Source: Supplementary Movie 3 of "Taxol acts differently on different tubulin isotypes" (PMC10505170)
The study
The authors assemble microtubules in vitro from purified recombinant tubulin of a single defined isotype, human α1β3 or zebrafish or human α1β4, and compare how the lattices behave with and without the drug taxol.

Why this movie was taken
It follows zebrafish (Dr) α1β4 microtubules assembled in 500 nM taxol, with the taxol then washed out using a solution of free tubulin without taxol. There are no cells. In this type of assay, microtubules grow at 30 °C from short stabilised seeds of porcine brain tubulin fixed to the glass of a flow cell, and unlabelled tubulin is imaged by dark-field, so microtubules appear as pale lines on a grey background; brightness is scattered light, not a fluorescent marker. Single panel. The printed clock (min:sec) runs from 00:00 to 14:57, about 3 s per frame if evenly spaced. The moment of washout is not stated. Scale bar 10 µm. Text printed in the frames is the authors' own labelling.

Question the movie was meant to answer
What do these microtubules look like in taxol, and does their appearance change when taxol is washed out?

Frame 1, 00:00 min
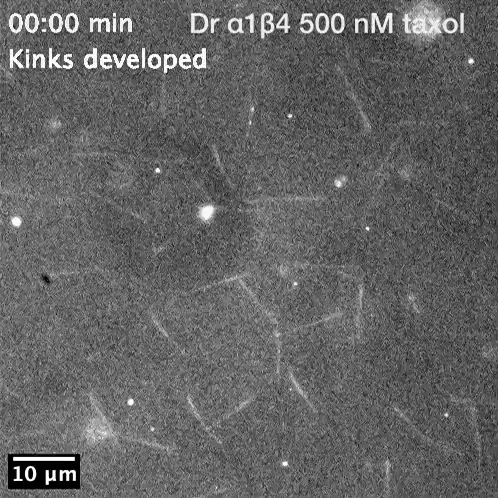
Each microtubule here is a hollow tube of αβ-tubulin dimers stacked head to tail into protofilaments that bond side by side. GTP-tubulin adds at the ends and GTP is hydrolysed within the lattice; without drug, loss of the GTP-rich cap lets the protofilaments peel apart. Taxol binds β-tubulin on the luminal side and stabilises the polymer; in other work it also lengthens dimer spacing [PMC11471893] and can change protofilament number [PMC8713758]. A normal microtubule is so stiff, with a persistence length of the order of millimetres [PMC4790857], that it should look almost straight over the tens of micrometres filmed here.

In 500 nM taxol, these zebrafish α1β4 microtubules do not all look straight. The authors' label reads "Kinks developed". One at lower right bends partway along its length, and near the centre several straight segments, roughly 5–15 µm long, meet at abrupt angles. The lower-right bend suggests a local lattice fault, perhaps where protofilament number or lattice spacing changes. The central corners are less certain: one kinked polymer and several microtubules meeting at their ends would look alike, and faint stretches may simply lie out of focus.

Washout will test whether the kinks need bound taxol: if so, bent polymers should straighten; if the faults are built in, their bends should persist.

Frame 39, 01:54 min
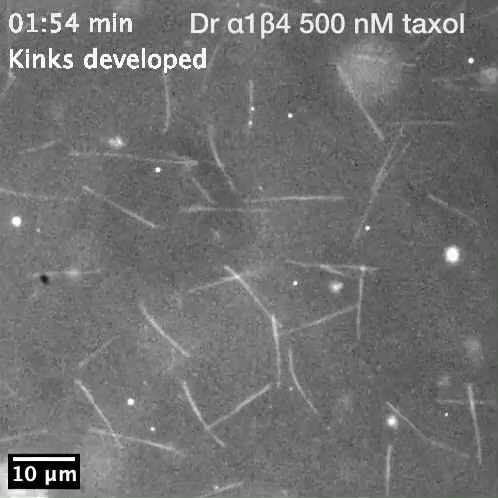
The microtubules are growing: GTP-tubulin is still adding at their ends, and I see no rapid shrinkage that would mark a catastrophe. Several ends advance by roughly 2–4 µm in just under two minutes, about 1–2 µm/min, as in the long microtubule above the central group. Clearer imaging accounts for part of the apparent gain in filaments, but not for these steady advances. Free tubulin is therefore present, and stabilised lattice is probably surviving behind each growing tip.

Growth also settles what the central corners are: most of that "chain" is separate microtubules, because tips have now grown past two of its corners, and the corner to its right has likewise become a crossing. Stronger candidates for true bends are subtler: the short microtubule beside the central group curves by about 20°, and the one near the lower right turns through a similar angle. These bends persist as the ends extend, which fits deformation held within the lattice, though attachment to the glass could also hold it. The washout is not identifiable here.

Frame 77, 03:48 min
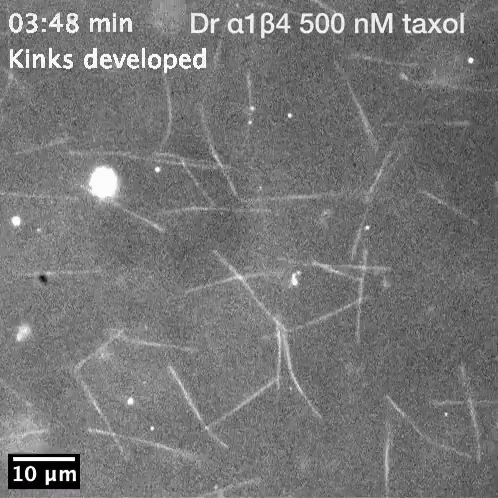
The microtubules keep growing from their ends, and one of them shows that the polymers are not pinned to the glass along their length. The filament left of the central group swings back and forth about its lower end: it tilts over by about 20° up to 02:27, swings part of the way back by 02:39–02:45, then tips further to lie almost level by 02:57, about 40° from where it began, with its free tip near a neighbour. Its lower end stays nearly in place throughout. That neighbour barely moves and the swing reverses, so a steady flow is an unlikely cause; probably a tether near the lower end acts as a hinge and thermal motion swings the rest until it meets the neighbour. The new corner it makes is two microtubules meeting, not a kink.

Other tips add about 4 µm, near 2 µm/min, with no catastrophe visible. The short microtubule beside the central group keeps its bow as its upper end grows to meet the central filament, and one in the upper left extends a bent lower end. With loose tethering possible, persistent curvature in the lattice becomes more plausible, though unproven. Nothing yet suggests straightening or marks the washout.

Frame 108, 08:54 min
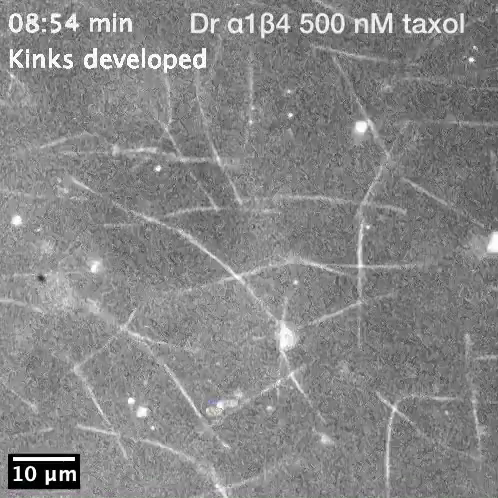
The microtubules keep assembling, and some of the lattice is curved. Lengths change little up to 05:06. The 08:54 view stands out of sequence, between 05:17 and 05:24, so it shows the array more than three minutes later and the steps between cannot be followed here. In it, a gap of about 9 µm between the long central microtubule and its neighbour toward the upper left is filled, making one smooth arc of over 40 µm. One or both ends grew across the gap; the tips may have annealed or may simply overlap.

A clearer bend lies at the bottom left. The long microtubule there is straight to within about 2° at 05:06, but at 08:54 its free part curves by about 17° over some 20 µm before it reaches a short neighbour. Thermal bending of a normal lattice should give only about 6° over that length, so lattice strain or a contact holding the tip is probable. The lower-right bend keeps its angle of about 20°, and the microtubule descending from the upper right is already an arc at 05:06. The horizontal one above the central group has become slightly bowed. The tight corner at lower right may be one bent polymer or meeting tips.

I see no widespread depolymerisation or straightening. The label on this view is unchanged, so nothing yet identifies the washout.

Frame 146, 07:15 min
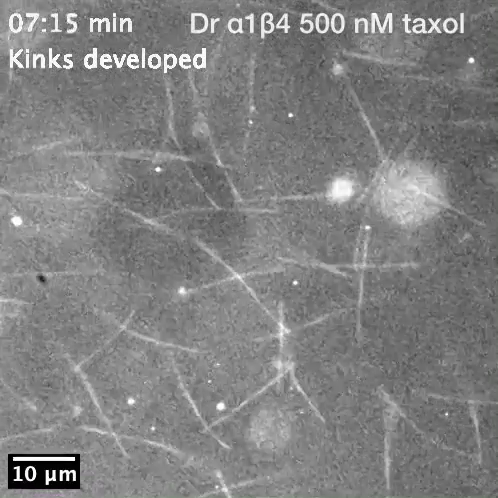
The microtubules are still assembling in taxol, and the clock places this frame before the 08:54 view, so what look like losses here are lattice not yet added or out of focus. From 05:39 to 07:15 the central and upper-left microtubules stay separate while the gap between them narrows from about 6 µm to no more than about 3 µm, so the 40 µm arc at 08:54 probably came from two tips meeting, by annealing or overlap.

True bending develops in the same period. The long bottom-left microtubule, straight at 05:06, now curves downward by about 14° over 21 µm as its tip extends, while the bend near the lower right is unchanged. Higher at lower left, two other microtubules still have a gap between them, and at lower right the horizontal polymer's tip stops short of the corner seen at 08:54, so part of that corner is a junction rather than bent lattice. Right of centre, two polymers run side by side about 1 µm apart and look like one line by 08:54, probably by lateral association or overlap.

The horizontal microtubule above the central group is still nearly straight, so its bow develops after 07:15. I see no catastrophe, straightening or identifiable washout.

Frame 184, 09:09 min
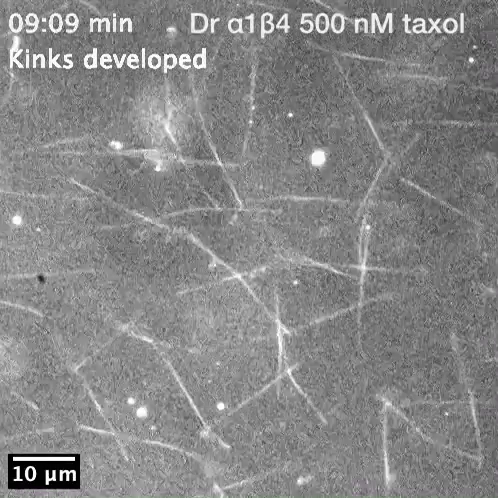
The microtubules are still growing, and their tips are reaching neighbours, so many of the new corners are junctions between polymers. The central and upper-left microtubules show this best: at 08:30, and again at 09:00, their ends lie side by side with a visible offset, so the long arc at 08:54 was two overlapping polymers rather than one annealed lattice. At lower left, the gap between two microtubules has closed into an apparent bend, but part of one seems to continue faintly past the corner, which favours contact or overlap over a kink. The arm right of the central junction is clear again beyond the long vertical microtubule; it had already crossed there by 05:06, so most of its apparent gain is focus rather than growth.

Some bending is real all the same. The microtubule descending from the upper right forms a smooth arc of at least 35° before running alongside the vertical one, the long bottom-left one keeps its curve, and the lower-right one keeps its bend of about 20°. Strained lattice or contact forces could hold these shapes. The pair right of centre has not become one line: the two stay distinct above their convergence, and their spacing varies, so they are probably only partly tethered or associated.

I see no sustained shrinkage or general straightening, and the label is unchanged, so the washout remains unidentifiable.

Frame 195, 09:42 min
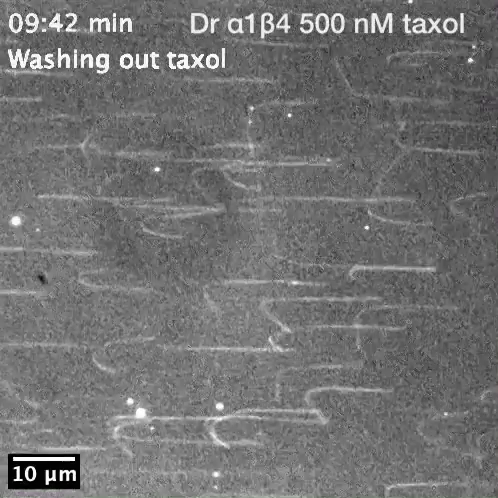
The washout has begun, between 09:33 and 09:36, when the label also changes to "Washing out taxol", and fluid drag is now bending the microtubules rather than any visible response to taxol loss. At 09:33 they still hold their taxol shapes; most lie parallel to one axis by 09:42, with free ends probably swept downstream, to the right. Many keep a short stub in place and turn sharply beside it, as expected for polymers held at the seed or a few tethers and otherwise free. The near-vertical microtubule at lower right keeps its lower end while the rest swings over at roughly its former length, about 12 µm, so this is reorientation, not depolymerisation. At upper right, a microtubule that was straight in taxol is now bent sharply over.

Several hairpins curve with a radius of about 2 µm, a few apparently tighter, yet look continuous, so the lattice tolerates this bending without obvious breakage. In gliding assays, taxol-stabilised microtubules that broke did so at a mean radius near 0.6 µm [PMC9719553], so survival here is not surprising. The adjacent pair on the right now trails as separate arms, which weakens my suggestion of stable association. Because flow both straightens free lengths and bends anchored ones, the loss of earlier curves cannot yet be credited to taxol removal; shape after flow stops is the real test.

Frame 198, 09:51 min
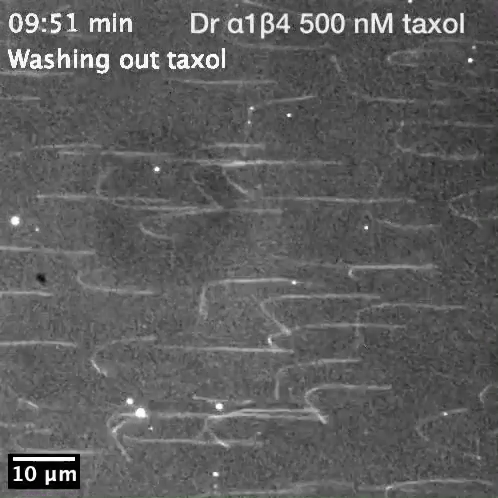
The microtubules are still held in flow, and nothing yet shows a response of the lattice to taxol loss. Most free arms trail along the same axis, with only small tilts and sideways wobbles at anchored bends, so drag probably fluctuates but still outweighs the polymers' elastic recoil.

Two microtubules left of centre that looked interrupted at 09:42 are now continuous around their bends, joining stub to trailing arm. The missing lattice was probably just out of focus, as a loosely tethered segment lifted off the glass, which supports bending without breakage. For the same reason, the fainter diagonal stretches at upper right need not have depolymerised.

Most well-focused arms keep their length. At the earlier 1–2 µm/min, growth would add only 0.15–0.3 µm in 9 s, too little to see, though widespread rapid shrinkage should show. Bound taxol may also leave more slowly than the solution is exchanged, so the test still waits for flow to stop.

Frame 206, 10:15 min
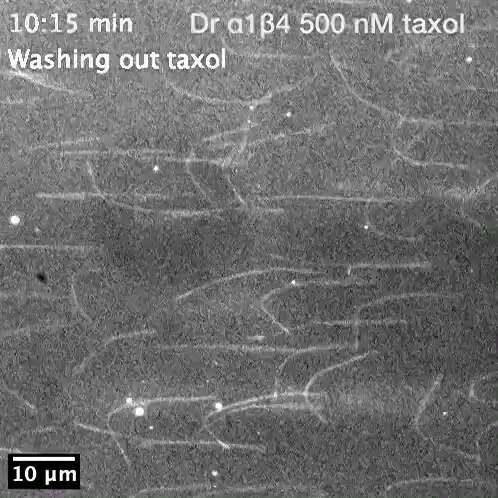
The microtubules are starting to recoil from the flow, which shows that much of the flow-induced bending was elastic. Drag fluctuates first: some arms tilt away from the flow axis by 10:00, then are pressed back into line through 10:06. Between 10:06 and 10:15 many hairpins open into wider arcs. The bent microtubule at lower right swings its arm well away from the axis, and one at left turns its trailing arm almost perpendicular to it. Drag has therefore weakened, though residual flow may persist because many other microtubules remain aligned.

The central microtubule's sharp corner opens into a shallow arc as its lower end moves upstream, and the same end had swung briefly at 10:00; I was therefore wrong to treat every short stub as fixed.

Arms I can follow reappear without obvious breakage or marked shortening, and faint stretches may be out of focus. The remaining curves are not yet evidence about taxol loss: residual drag, tethers or built-in lattice strain could each hold them.

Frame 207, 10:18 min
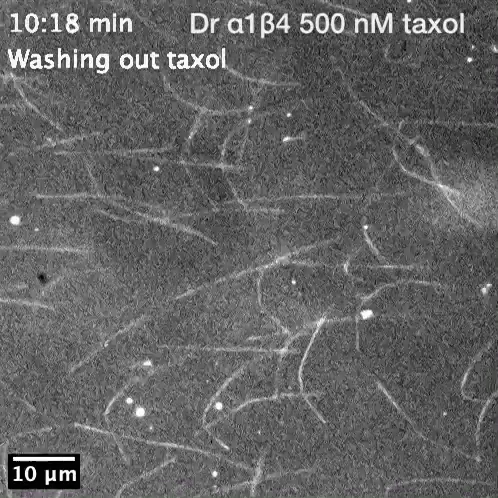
The microtubules are now springing back as drag falls further, releasing much of the bending energy stored during flow. The microtubule below and right of centre has opened its tight hairpin into a broad arc about 20 µm long that still turns by roughly 60°, with no break along it; the bend is elastic, but it is caught only partway through recoil. The central microtubule also opens further while still bent. Free arms swing in different directions: several below centre turn upward, while the long one at upper right turns downward and crosses its neighbour. A new flow direction would not explain this; each arm is probably recoiling toward the direction set by its own anchored part.

Recoil over seconds is reasonable for stiff polymers of this length in water, and too little tubulin would add in 3 s to matter. The straightening therefore follows the release of drag and cannot be credited to taxol loss. Some arms remain along the flow axis, and the tight bend low in the centre persists, perhaps through tethers or lattice strain, so relaxation is incomplete.

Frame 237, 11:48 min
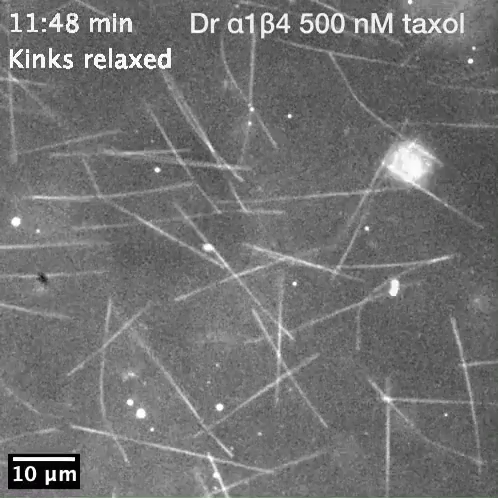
The microtubules have relaxed into mostly straight rods, and the lattice has survived taxol washout. Nearly all the recoil is over by 10:30, when the label changes to "Kinks relaxed". The tight bend low in the centre has opened too. A few release later: the arc left of centre resolves into straight polymers soon after 11:03, and near the lower right an arm swings upright by 11:27, as if tethers or neighbours had let go.

Some bends that stood in taxol are gone. The long bottom-left microtubule, curved by 11–17° before the flow, is straight to within about 4° by 10:51, and the one descending from the upper right has lost its arc. This fits curvature that needed bound taxol, perhaps through altered lattice spacing. However, flow could also have broken restraining contacts; a wash with taxol present would separate these.

The bends that remain have two origins. The lower-right one keeps the angle of about 20° it had in taxol, so the wash did not undo it. Those at upper right, lower left and right of centre, roughly 25°, 33° and 50–60°, belong to microtubules that were nearly straight in taxol and took these shapes in the flow; the last now lies along a neighbour that probably holds it. I see no widespread shrinkage, and some ends lengthen, so the supplied tubulin is probably sustaining growth.

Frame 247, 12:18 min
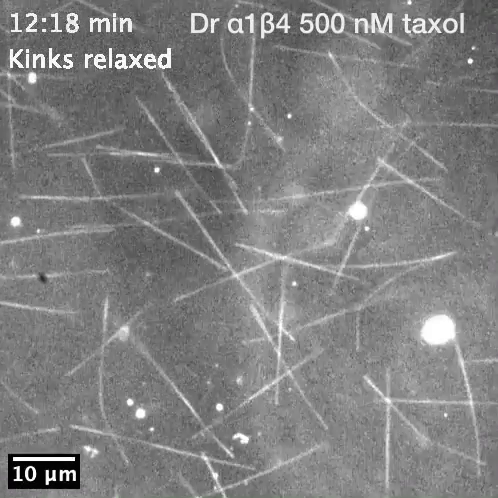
The microtubules stay relaxed and mostly straight over these 30 s, and kinks do not visibly return. Their free ends still swing, probably by thermal motion. Right of centre, one arm separates from and approaches a crossing neighbour more than once, and by 12:18 the two read as one bent line, so this corner is probably an overlap. Another corner just above it, where two polymers nearly meet, is visible by 12:03 and then varies in clarity, so growth into contact is possible but unproven. The hook near the upper centre at 12:18 could be a deflected tip or two overlapping polymers.

A few ends gain roughly 1–2 µm, including one at upper left, which fits continued tubulin addition, although sliding or focus could account for part. I see no rapid shrinkage.

The bends at upper right and top centre persist almost unchanged. The upper-right microtubule was straight before the flow, so a tether or contact set during the wash is likelier there than a leftover taxol kink, and the top-centre one cannot be matched to a polymer seen earlier. The lower-right bend, which does predate the wash, also keeps its angle, so washout has not straightened every polymer.

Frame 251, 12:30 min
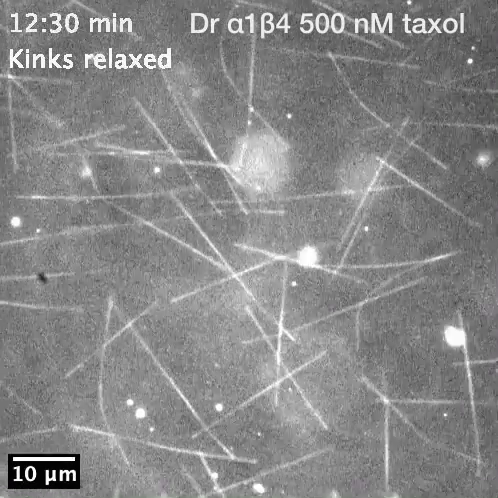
The microtubules stay relaxed, and two corners right of centre come apart as their free arms move, which favours contacts between separate polymers over lattice kinks. In the lower one, the two arms still read as one bent line at 12:18, but by 12:24 one has swung away into a nearly straight rod, most likely through thermal motion of a polymer held along only part of its length. The corner just above it lasts until 12:27; by 12:30 the side arm is no longer visible there, leaving the upright microtubule straight to its tip. About 8 µm disappears in 3 s, too fast for ordinary depolymerisation, so the arm probably swung aside or out of focus, perhaps jostled by a passing particle.

One sharp bend does remain: the short upright stub beneath the lower corner runs on into the arm that flow folded over, and that arm still lies along its bowed neighbour. Lateral contact probably holds this turn of about 50°, because the same microtubule was nearly straight in taxol. The bend at upper right persists. I see no clear growth or sustained shrinkage over these 12 s.

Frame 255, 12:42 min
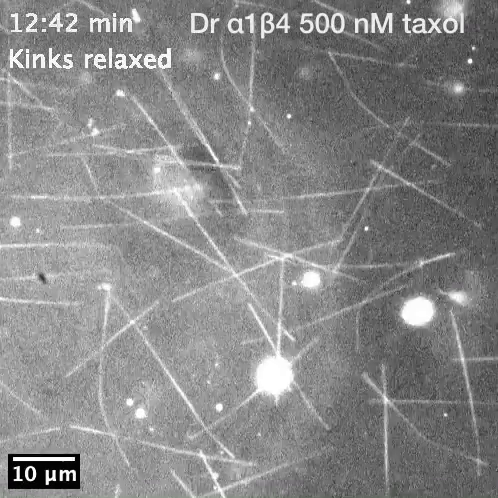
The microtubules remain mostly straight, and an arm lost from view at 12:30 has returned. Right of centre, it is faint at 12:33 and clear again by 12:36, reaching back to the upright microtubule at nearly its former length. Tubulin adding at 1–2 µm/min could not rebuild roughly 8 µm in seconds, so the polymer survived and probably just left the focal plane or swung away. This also tempers my last note: the corner's brief loss is not good evidence that two polymers separated, so either a contact or a bend remains possible.

Elsewhere, free parts still move. At far left, what read as one gently bent line is now two offset, nearly straight polymers, so that bend was overlap. At lower right, an upright microtubule shows about 6 µm more beyond a crossing, again too quickly for growth.

The upper-right bend persists, and I see no sustained shrinkage. A particle now hides the crossing below centre, so growth there cannot be judged.

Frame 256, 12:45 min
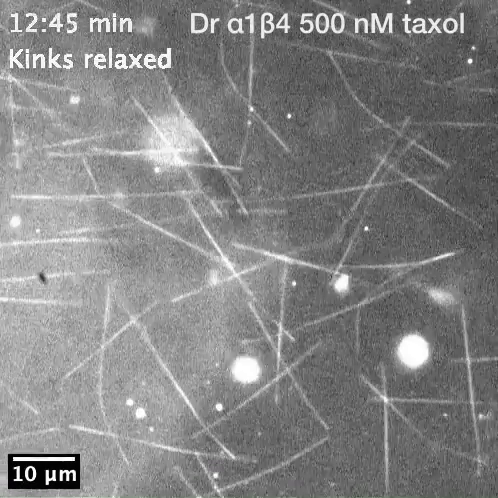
The microtubules remain assembled and mostly straight, and the particle's departure from the crossing below centre shows the lattice there is intact. One polymer runs straight through it for about 27 µm, and the upright one continues several micrometres beyond. With that stretch hidden before, its reappearance is not growth.

Right of centre, the sharp corner has softened into a faint rounded arc joining both arms within 3 s. That favours one flexing polymer over two touching tips, reversing the leaning in my 12:30 note, although defocus could blend two ends. Just below it, the polymer reaching right now reads as a smooth bow, perhaps bent by thermal motion or contact, or simply overlapping its neighbour.

The bends at upper right and top centre persist. The upper-right one took its shape in the flow, so it records incomplete recoil rather than a taxol kink that failed to relax. I see no clear depolymerisation; 3 s is too short to judge growth.

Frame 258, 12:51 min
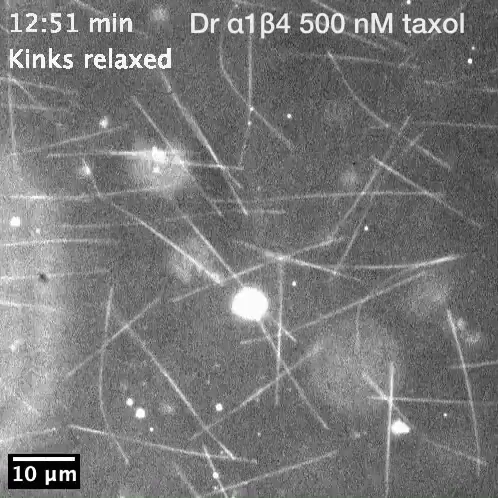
The microtubules stay assembled and mostly straight, and what changes is how their free ends pivot, probably by thermal motion about points held on the glass. Left of centre, one about 20 µm long turns by roughly 10° about its upper-left end, keeping its length. At far right, the upper end of the upright microtubule drifts about 2 µm toward its neighbours while its lower end stays put, leaving it slightly bowed. The long polymer right of centre lowers its right end by a similar amount.

The rounded arc right of centre is gone by 12:48. The arm from the central crossing is now nearly straight and seems to end just past the slanted polymer's lower tip, so two overlapping microtubules again look likelier, and my 12:45 leaning toward one flexing polymer is weakened. Below centre, two tips that nearly made a corner have also separated.

The top-centre and upper-right bends persist. I see no depolymerisation, and 6 s is too short to judge growth.

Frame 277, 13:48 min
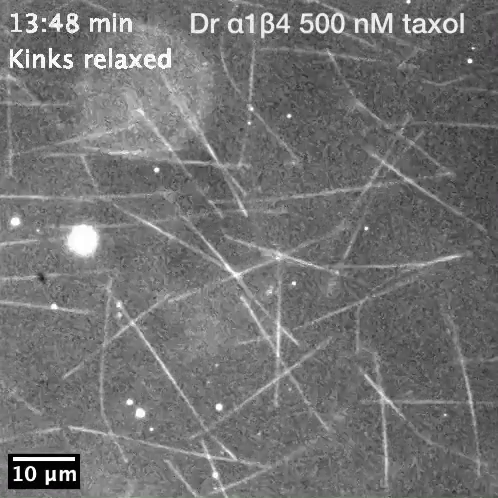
The microtubules keep growing without returning to a kinked form, so lattice assembly continues in the taxol-free tubulin. Over these 57 s several well-focused tips gain about 1–2.5 µm, including the lower tip below the top-centre bend and the upper end of the diagonal polymer below centre. That is close to the rate before washout, and I see no sustained shrinkage. Other ends lengthen or vanish too fast, or lie behind particles, and are not evidence either way.

Free parts still pivot. The polymer left of centre swings back to the central crossing by about 13:09, reversing its earlier turn, as expected for thermal motion. The lower-right upright leans over only after 13:39 and now looks slightly bent, perhaps by contact with its neighbours.

A new corner at top centre is probably a horizontal polymer meeting an upright one. At upper right the bend persists at about 25°. Its lower arm, which swung in the flow together with the bend as one polymer, has added roughly 4 µm since 10:51, so it grows outward without straightening the part already built.

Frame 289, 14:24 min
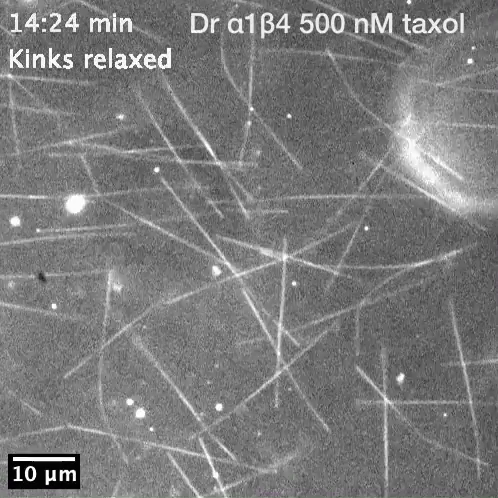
The microtubules remain relaxed and assembled, and the clearest shape change is another elastic recoil. At lower right, the upright polymer that looked bent at 13:48 is straight again by 13:54, supporting my suggestion that contact bent it rather than a lattice kink. Right of centre, a long polymer pivots to nearly horizontal while staying straight, as expected for thermal motion of a stiff, partly held rod.

Growth is probably continuing slowly: the tip below the top-centre bend gains roughly 1 µm, close to the earlier rate. Other apparent gains, such as about 3 µm on the upright at the central crossing, are too large for growth alone and probably include tilt or focus. The upper part of the lower-left diagonal fades, but its visible end varies rather than retreating steadily, so I would not call it depolymerisation.

The top-centre polymer reads as one continuous arc across its upright neighbour, as it has since the flow eased. Its shape in taxol was never seen, so tethers, contact at that crossing or strained lattice could each hold it. A drifting particle obscures part of the upper-right bend.

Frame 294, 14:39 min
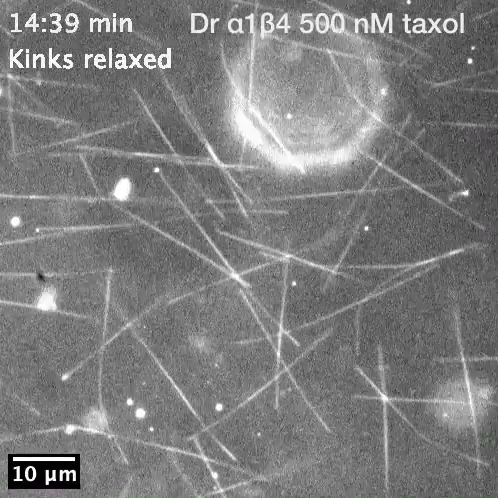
The microtubules stay assembled and relaxed, and the large drifting particle has moved off the upper-right bend, showing that this curvature is still there. It is probably one polymer about 30 µm long: the upper arc and nearly straight lower stretch have moved together since the flow, so the break seen at 14:30–14:36 was probably the particle's glare or focus. Because it was straight in taxol and bent in the flow, a tether or the neighbours it crosses probably hold it, although lasting lattice strain from the bending is also possible. The top-centre arc also keeps its shape.

Free parts elsewhere still pivot, probably by thermal motion. Right of the central crossing, an arm briefly seems to curve upward into the diagonal at 14:30–14:36, then fades, so it could be flexing or two polymers overlapping. At upper left, a line that looked slightly bent is now nearly straight.

The lower-left diagonal, whose upper part had faded, is clear again within seconds, too fast for regrowth, which confirms that it had not depolymerised. In 15 s growth would add under 0.5 µm, too little to judge.

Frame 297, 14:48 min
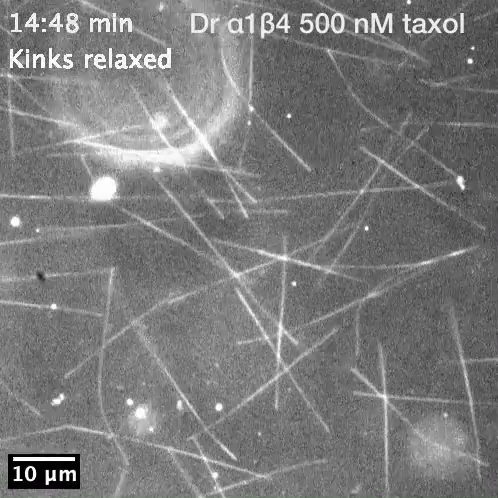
The microtubules remain assembled and relaxed. Several corners are still visible, so a minority of polymers either keep real curvature or meet neighbours. Particles drifting off give two clearer views. The top-centre microtubule's arc runs into a straight lower arm with no obvious gap, its tip essentially unmoved. At lower left, a shallow corner stays once the bright particle on it has gone, and growth explains it: two separate microtubules there faced each other across a gap of about 5 µm at 05:06 and 2–3 µm at 10:51, and their tips closed it only between about 14:27 and 14:39. This corner is therefore two abutting or overlapping ends, not a kink, and it shows that assembly has continued since washout.

Right of the central crossing, the arm again appears to curve smoothly upward into the diagonal. This shape has now come and gone more than once, as expected if a partly free polymer flexes thermally in and out of focus, though repeated overlap is still possible.

Near the bottom, one microtubule shows about 6 µm more than before, far too fast for growth, so it probably settled into focus. The upper-right bend persists, and I see no depolymerisation.

